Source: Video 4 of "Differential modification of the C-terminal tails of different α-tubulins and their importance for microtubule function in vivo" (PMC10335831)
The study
The authors ask what TTLL5, an enzyme of the tubulin-tyrosine-ligase-like family that adds glutamates to the tail of alpha-tubulin, does in Drosophila ovaries and wing nerves, using mutants and a Venus-tagged TTLL5 transgene.

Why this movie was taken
It is one of five movies comparing movement of oocyte cytoplasm (ooplasmic streaming) between genotypes. Here the flies carry the loss-of-function allele TTLL5 MiEx over a deficiency, plus wild-type Venus::TTLL5 expressed in the germline. Living stage 10B oocytes, dissected into halocarbon oil, were imaged in transmitted light (bright-field in the methods, DIC in the text) with a 60x objective. No fluorescence is shown; vesicles serve as flow tracers. Two oocytes are included, apparently one after the other. Methods give one frame per 2 s for 2 min; the printed clock, apparently min:s, reads 00:00 in the first frame and 02:58 in the last and probably restarts for the second oocyte. No scale bar is visible.

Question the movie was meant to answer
How, if at all, does the cytoplasm move in stage 10B oocytes of this genotype, and in what pattern?

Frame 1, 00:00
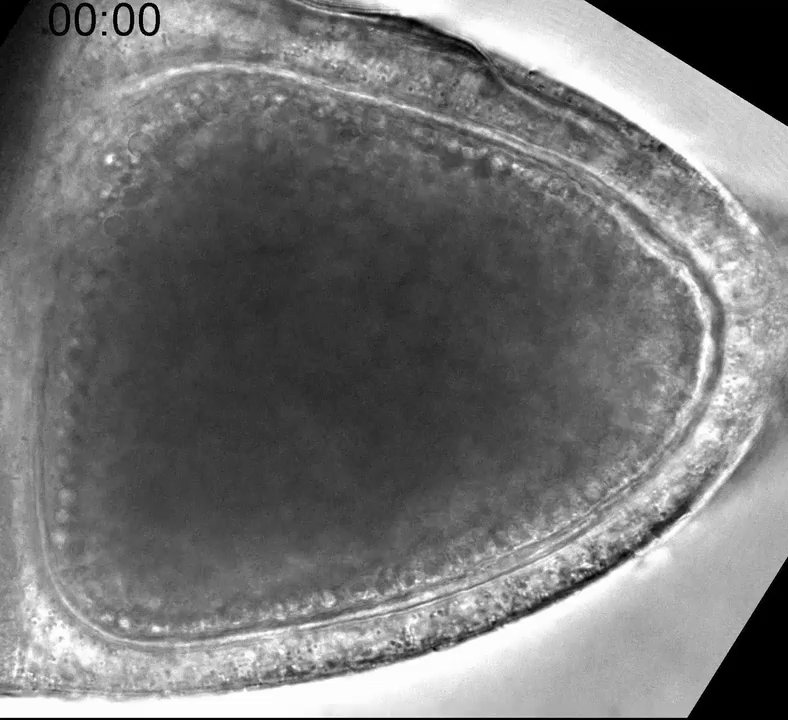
The oocyte fills most of this egg chamber. Its blunt anterior faces the nurse cells, largely out of view, and its tapered posterior and sides are wrapped in a thick layer of somatic follicle cells. The paired lines between oocyte and follicle cells probably mark the oocyte surface and the forming vitelline envelope. Yolk and other organelles make the deep ooplasm opaque, while round vesicles resolve along the cortex, where they can serve as flow tracers.

In wild-type oocytes at about this stage, the cytoplasmic actin mesh disappears and kinesin-1 drives fast streaming, by hauling cargo along microtubules and sliding microtubules against one another. Cortical microtubules align into parallel arrays, and the ooplasm circulates as a body, mixing in nurse-cell cytoplasm and helping posterior determinants reach their anchor.

TTLL5 adds glutamates to the alpha-tubulin tail, which could tune how motors use these tracks. This female lacks normal endogenous TTLL5 but expresses Venus::TTLL5 in the germline, so the movie tests whether the transgene supports ordered flow.

For now the oocyte looks intact, with a smooth outline and a continuous follicular layer. One frame cannot show whether the ooplasm is moving; that requires following vesicles over time.

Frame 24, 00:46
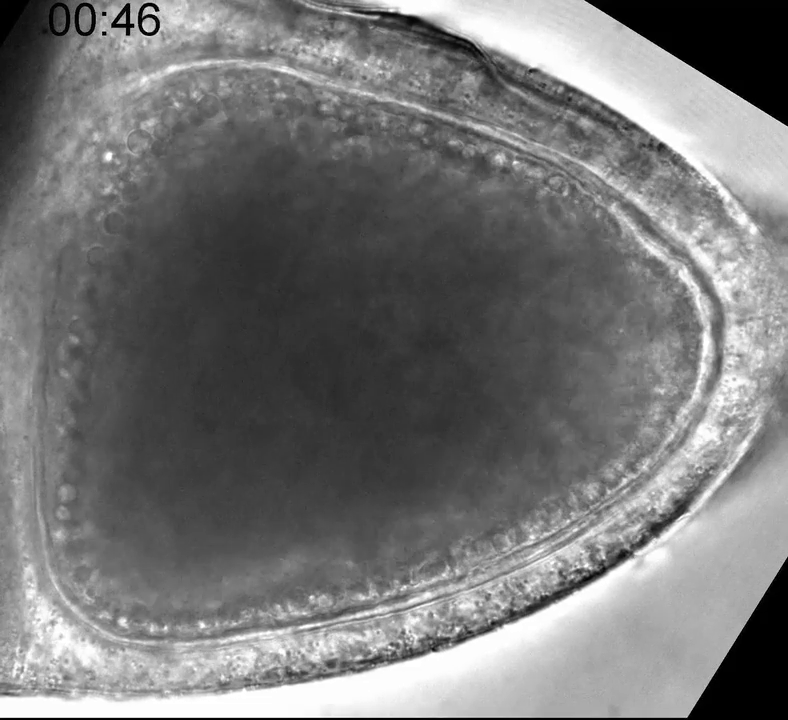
The ooplasm is streaming as one body, turning in a single vortex that fills the visible section of the oocyte, while the outermost layer stays nearly still. Yolk and organelle texture runs toward the posterior beneath the side bearing the ring-shaped vesicle, rounds the posterior, returns along the opposite side and crosses behind the nurse-cell border to the corner it left. The quiet centre lies slightly posterior to the middle of the cell. The faster streams cover roughly 5–9% of the oocyte's length per minute, so no patch could complete a circuit in 46 s; the closed loop comes from the directions that patches take around the cell.

Many cortical vesicles, including the ring-shaped one and a bright one at the anterior corner, keep almost the same positions. The unmoved outline and follicle cells argue against stage drift.

This split suggests cortical vesicles are held by the actin-rich cortex or anchored microtubules, while motors drive the freer material inside. In wild-type oocytes, kinesin-1 hauls cargo and slides microtubules to drive such flow [PMC7112953]; that is probably the drive here, but no microtubules are visible.

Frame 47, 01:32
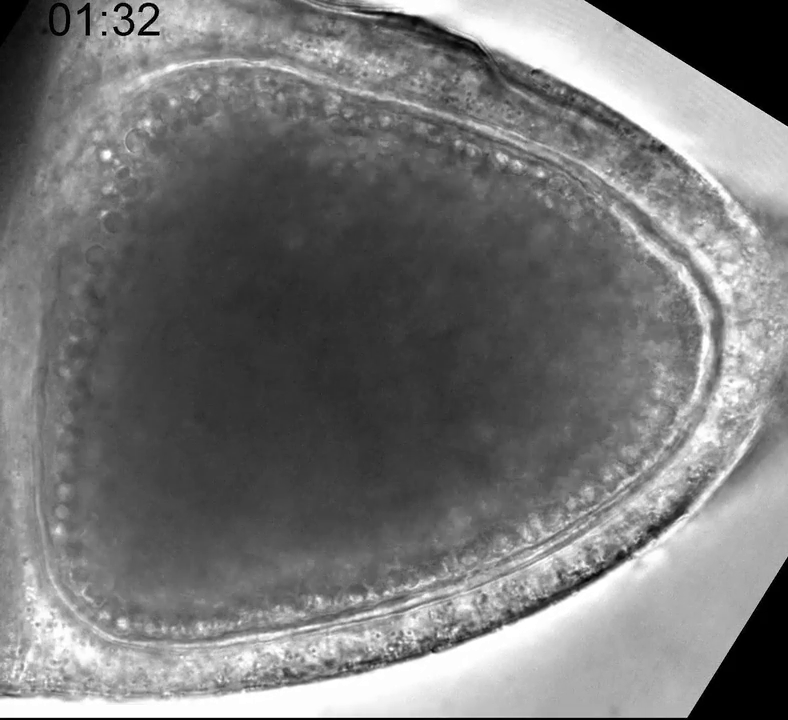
The ooplasm keeps circulating through a second 46 s, in the same sense and around almost the same centre, so the ordered flow is steady and not a brief twitch. Individual pale patches beneath the side with the ring-shaped vesicle can be followed for nearly half a minute and all travel toward the posterior; material along the opposite side returns anteriorly. The streams on both sides and behind the nurse-cell border cover about 8–9% of the oocyte's length per minute. The outline does not visibly expand and the flow closes on itself, which argues against nurse-cell dumping pushing the contents around and fits an internal, motor-driven flow.

The cortical vesicle layer remains largely in place. The ring-shaped vesicle stays at its site but is fainter by 01:32, and several large anterior-corner vesicles also persist, although the small ones around them change in appearance. That probably reflects limited jostling or slight shifts in depth, with the flow shearing past a layer held at the cortex.

A vortex that spans the cell implies that the force-producing elements are aligned over long distances, as streaming microtubules are in wild type; here that alignment is inferred from the flow.

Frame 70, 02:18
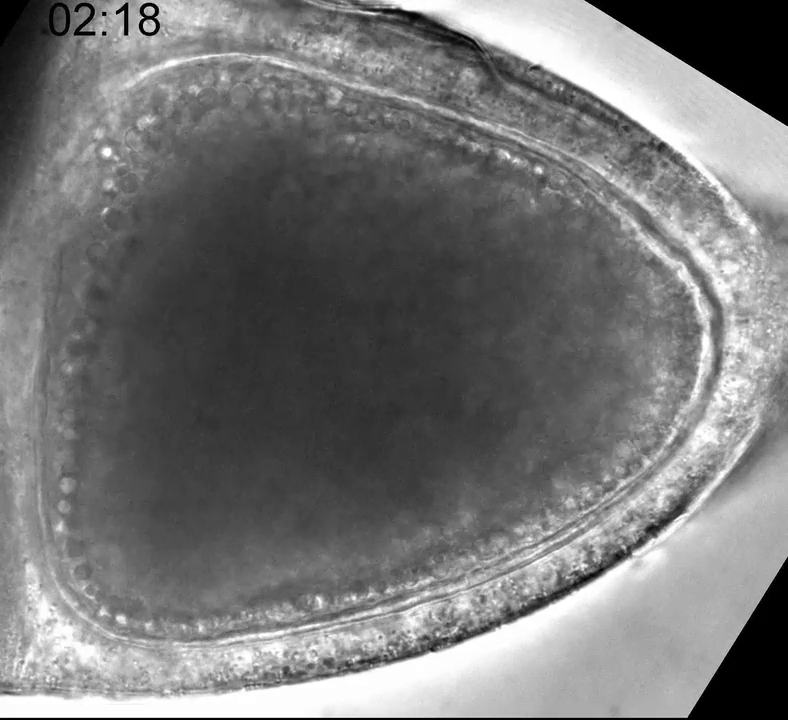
The ooplasm is still circulating past two minutes, with the vortex unchanged in direction, position and speed. One bright vesicle just inside the cortex, beneath the side with the ring-shaped vesicle, is carried toward the posterior by about 5% of the oocyte's length between 01:34 and 01:58, while texture along the opposite side travels back toward the nurse cells. Motion this steady needs a continuous energy supply, most likely kinesin-1 working on microtubules, although the motor itself is not visible.

The cortical layer changes much more slowly, and not equally everywhere. The bright anterior-corner vesicle and the cluster along one side hold their places, but large round vesicles now stand out elsewhere along the anterior cortex, and the bead-like row on the opposite posterior side has become less distinct. So the vesicles are probably only loosely held, some creeping or rolling at the edge of the faster flow. A slight focus change could also contribute.

No patch can make a full circuit while it is watched, because a turn at this speed would take a quarter of an hour or more. The pattern is nevertheless ordered: material around the whole rim of the moving ooplasm travels in one rotational sense.

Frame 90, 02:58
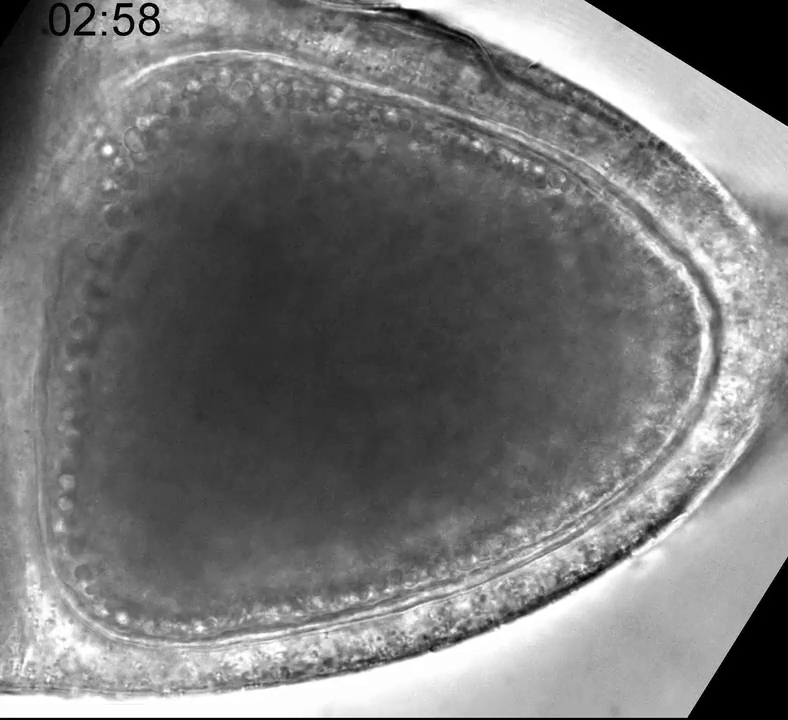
The ooplasm is still streaming nearly three minutes in, and the vortex shows no sign of running down or reversing. The stream beneath the side with the ring-shaped vesicle still runs posteriorly at about 9% of the oocyte's length per minute. Near the posterior pole, pale patches of yolk and organelle texture turn with the flow toward the opposite side, while the fine granular fringe against the cortex and the oocyte outline stay put. Active transport therefore keeps mixing the interior beside a slower cortex, probably through kinesin-1 and microtubules.

Along the anterior half, the bright corner vesicle and the pair facing the nurse cells remain in place. Round vesicles beneath the side cortex look crisper, and one ring becomes clear at the posterior end of the bead-like row; slow creep or a small depth change could explain this.

This oocyte keeps one ordered, cell-wide circulation throughout its recording. That fits flow supported by the transgene, but attributing rescue requires the mutant without the transgene.

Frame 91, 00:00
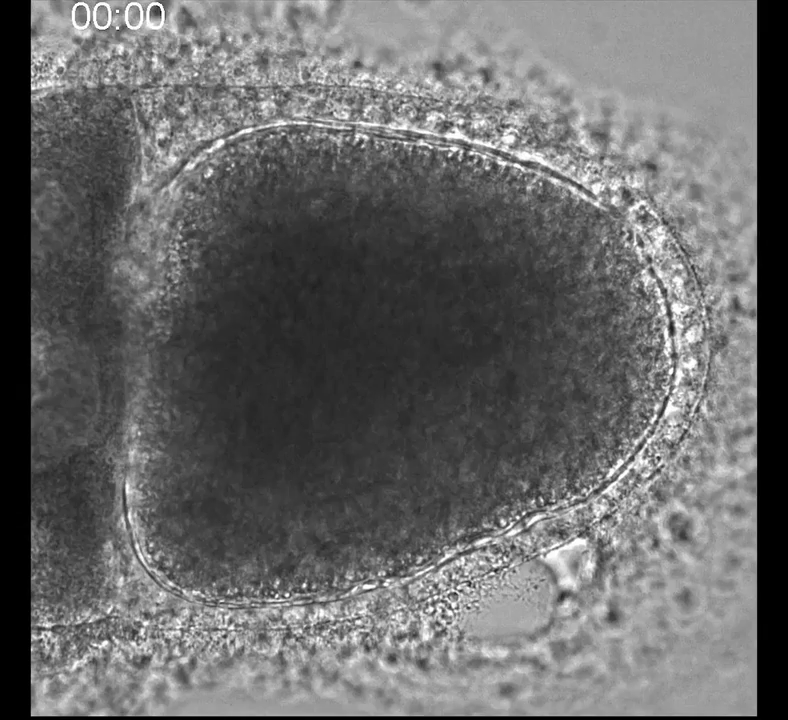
A second oocyte now begins its own recording, so the differences from the last view separate two cells and are not changes over time. Its blunt anterior abuts large, dense nurse cells that have not visibly emptied, which fits stage 10B, before rapid dumping. Follicle cells wrap the sides and posterior, and tissue wedged into the anterior corners is probably the centripetal follicle cells that move in between oocyte and nurse cells at this stage.

The paired line around the oocyte, probably its surface and the forming vitelline envelope, is wavy along one side and interrupted at the posterior shoulder. That could mean patchy envelope assembly, local deformation or the line leaving focus.

This ooplasm looks finely granular, with small vesicles lining the cortex rather than the large rings seen in the first oocyte. This gives an independent test of whether the cytoplasm moves in this genotype, but a single starting view cannot yet show motion or its pattern.

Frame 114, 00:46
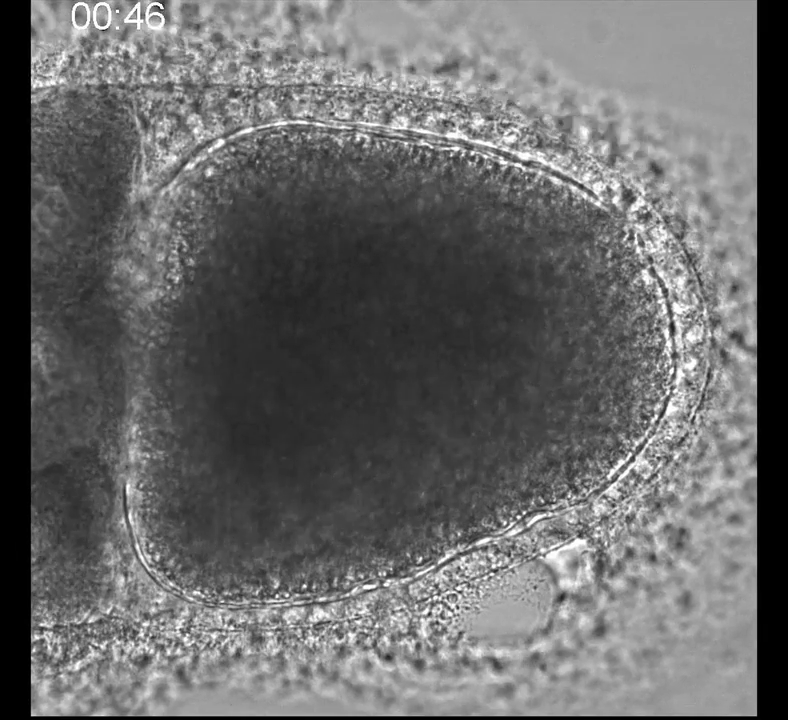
The second oocyte is also circulating its ooplasm, so ordered streaming is not peculiar to the first cell, but here it is slower and turns in the opposite sense as viewed. Fine texture moves anteriorly beneath the side that ends in the shoulder gap, crosses behind the nurse-cell border toward the wavy side, runs posteriorly along that side and turns back across the posterior. These streams cover about 2–3% of the oocyte's length per minute, while the granules lining the cortex largely keep their pattern. This repeats the mobile interior beside a slower cortex, as expected if kinesin-1 drives transport and microtubule sliding within a cell whose periphery is anchored by actin. The opposite sense need not mean opposite biology, because the oocyte may simply lie with its other face up.

The oocyte outline does not swell and the nurse cells in view do not visibly shrink, so rapid dumping is an unlikely source of the motion. The surface line keeps its waves and its posterior-shoulder gap for 46 s, which argues against a passing contraction but not against patchy envelope or a fixed focus effect.

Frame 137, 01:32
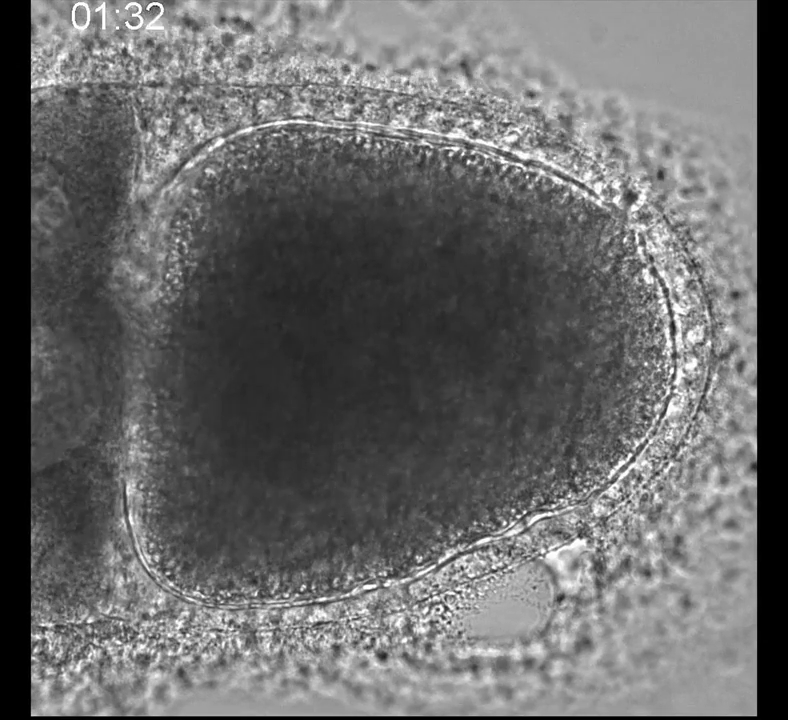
The second oocyte keeps circulating its ooplasm through another 46 s, in the same sense as before, so its motion, like the first cell's, is sustained. Texture beneath the wavy side runs posteriorly at nearly 4% of the oocyte's length per minute, the opposite side returns material anteriorly a little more slowly, and the stream behind the nurse-cell border is fastest, at about 6%. The granules against the cortex largely hold their places. That fits motor-driven transport, probably by kinesin-1, inside a retained cortical layer.

The oocyte outline, its waves and its shoulder gap persist, so I see no sign of contraction or filling. In the nearest nurse cells, rounded pale structures become clearer, perhaps through local movement of their contents or a slight change in depth; their boundary with the oocyte stays put, so this is not evidence of dumping.

Granular material outside the follicle layer also shifts, but around the posterior it moves the opposite way to the ooplasm beside it. Debris lying over the oocyte therefore cannot account for the internal circulation.

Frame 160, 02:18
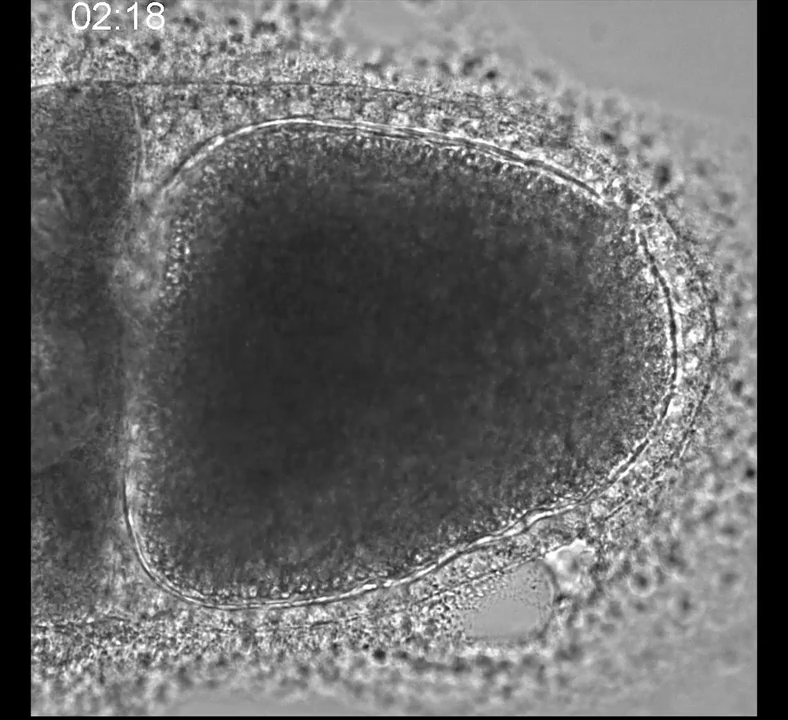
The second oocyte keeps its interior circulating past two minutes, so both cells of this genotype sustain ordered motion instead of twitching and stopping. Patches beneath the wavy side still travel posteriorly and those beneath the opposite side anteriorly, at about 3–4% of the oocyte's length per minute, and the posterior texture still turns between them. The granules lining the posterior cortex and the oocyte outline barely change. Opposite flow along the two sides, joined across both ends, is bulk circulation and cannot come from local jitter of single organelles; kinesin-1 on microtubules probably drives it.

The rounded pale structures in the nearest nurse cells have blurred again, while vesicles in the side follicle cells look crisper. A small depth change probably explains both, and could also exaggerate slow shading changes in the opaque core, but it could not produce this directed circuit. The nurse cell–oocyte boundary stays put, so dumping is still not visible.

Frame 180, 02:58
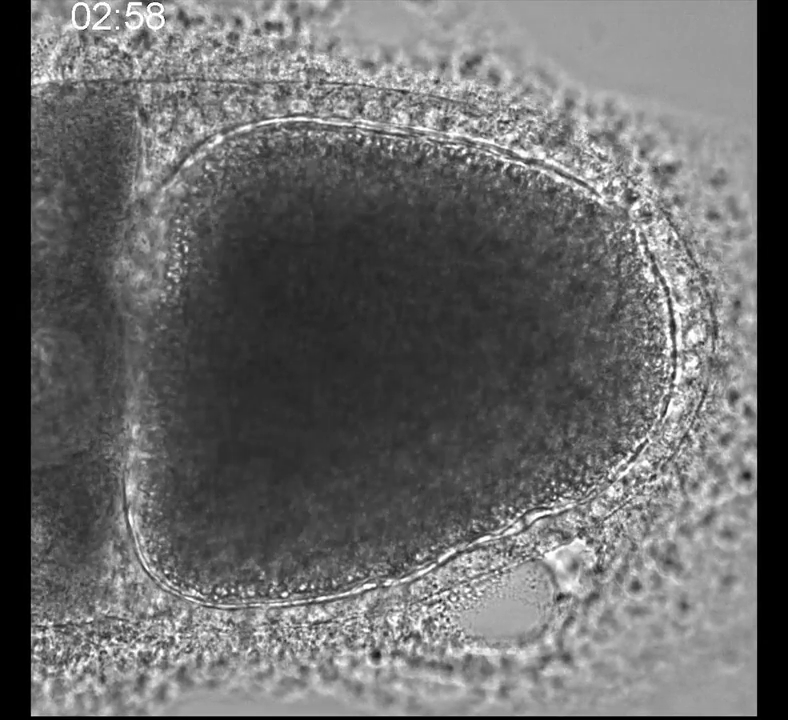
The second oocyte is still circulating its ooplasm at the end of its recording, so both cells of this genotype sustain ordered flow for about three minutes. The two sides continue to run in opposite directions, at about 2–3% of the oocyte's length per minute, and the posterior texture still turns between them beside steadier cortical granules. Flow behind the nurse-cell border is weaker and less uniform than before. One diffuse pale patch, perhaps an organelle cluster below focus, shows deep in the posterior half near 02:38, has barely shifted by 02:46 and is lost by 02:52. The slow shift fits the weaker flow deep inside, and its loss probably reflects movement in depth.

Kinesin-1 remains the probable motor, since the oocyte outline and nurse-cell boundary hold and dumping is not visible.

Together, the two oocytes show ordered circulation with wild-type Venus::TTLL5 present, fast in the first and slower in the second. Whether TTLL5 supplies that order needs comparison with wild type and the mutant lacking the transgene.

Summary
A late-stage Drosophila oocyte mixes its cytoplasm internally. In wild type, kinesin-1 carries cargo along microtubules and slides them, and the ooplasm is dragged along once the actin mesh disappears. TTLL5 could tune this by glutamylating alpha-tubulin.

In the first oocyte (00:00–02:58), the ooplasm turned as one vortex: posteriorly beneath the side with the ring-shaped vesicle, around the posterior, back along the opposite side and across behind the nurse cells. Its fast streams covered up to about a tenth of the oocyte's length per minute, without pause or reversal. In the second oocyte (clock restarted, 00:00–02:58), a slower vortex, mostly 2–4% of the length per minute, turned in the opposite sense as viewed. Cortical vesicles stayed largely in place in both cells.

Neither oocyte visibly swelled, and the second oocyte's nurse cells did not visibly shrink, so rapid dumping is an unlikely cause. Kinesin-1 is the probable motor, but neither it nor microtubules were visible.

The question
The movie answers this for these two cells. The cytoplasm of both stage 10B oocytes streams for about three minutes in an ordered, cell-wide circulation. No patch completes a turn in that time; the closed pattern comes from the consistent directions of material around each cell.

The companion movies suggest what the transgene does. Both control oocytes show one ordered vortex, with fast streams near a tenth of the oocyte's length per minute. Both TTLL5 MiEx/- oocytes move at less than half that speed, one with almost no net circulation and one with a slow partial circulation. The first oocyte here matches the controls, and the second is ordered but intermediate in speed. This supports restoration by Venus::TTLL5, complete in one cell and partial in the other. With two oocytes per genotype and unmatched focal planes, it does not measure how reliable the rescue is; one of the two overexpressing oocytes also moves slowly with little net circulation.

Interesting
1. The two vortices turn in opposite senses as viewed, as do those of the two control oocytes, and the second is roughly half as fast or slower. I am confident of the directions. Which face of the oocyte lies uppermost could explain the sense, and age, depth or transgene level the speed. Other work finds that the flow often rotates around the oocyte's long axis [PMC13622435], whereas these vortices turn in a plane containing that axis. Volumetric imaging of staged oocytes, with Venus level measured, would separate these causes.

2. Cortical vesicles stay largely in place beside the circulating interior in both oocytes. Actin or anchored microtubules may hold them. I am fairly confident of the retention, but not of its cause. Tracking vesicles at several depths, then acutely disrupting actin or microtubules, would test this.

3. The surface line of the second oocyte is wavy along one side and interrupted at the opposite posterior shoulder throughout its recording. Patchy vitelline envelope or local deformation could produce this. I am confident that the appearance persists, but unsure it is structural, since a fixed focus effect remains possible. Z-stacks with membrane and vitelline-envelope markers across genotypes would distinguish these.

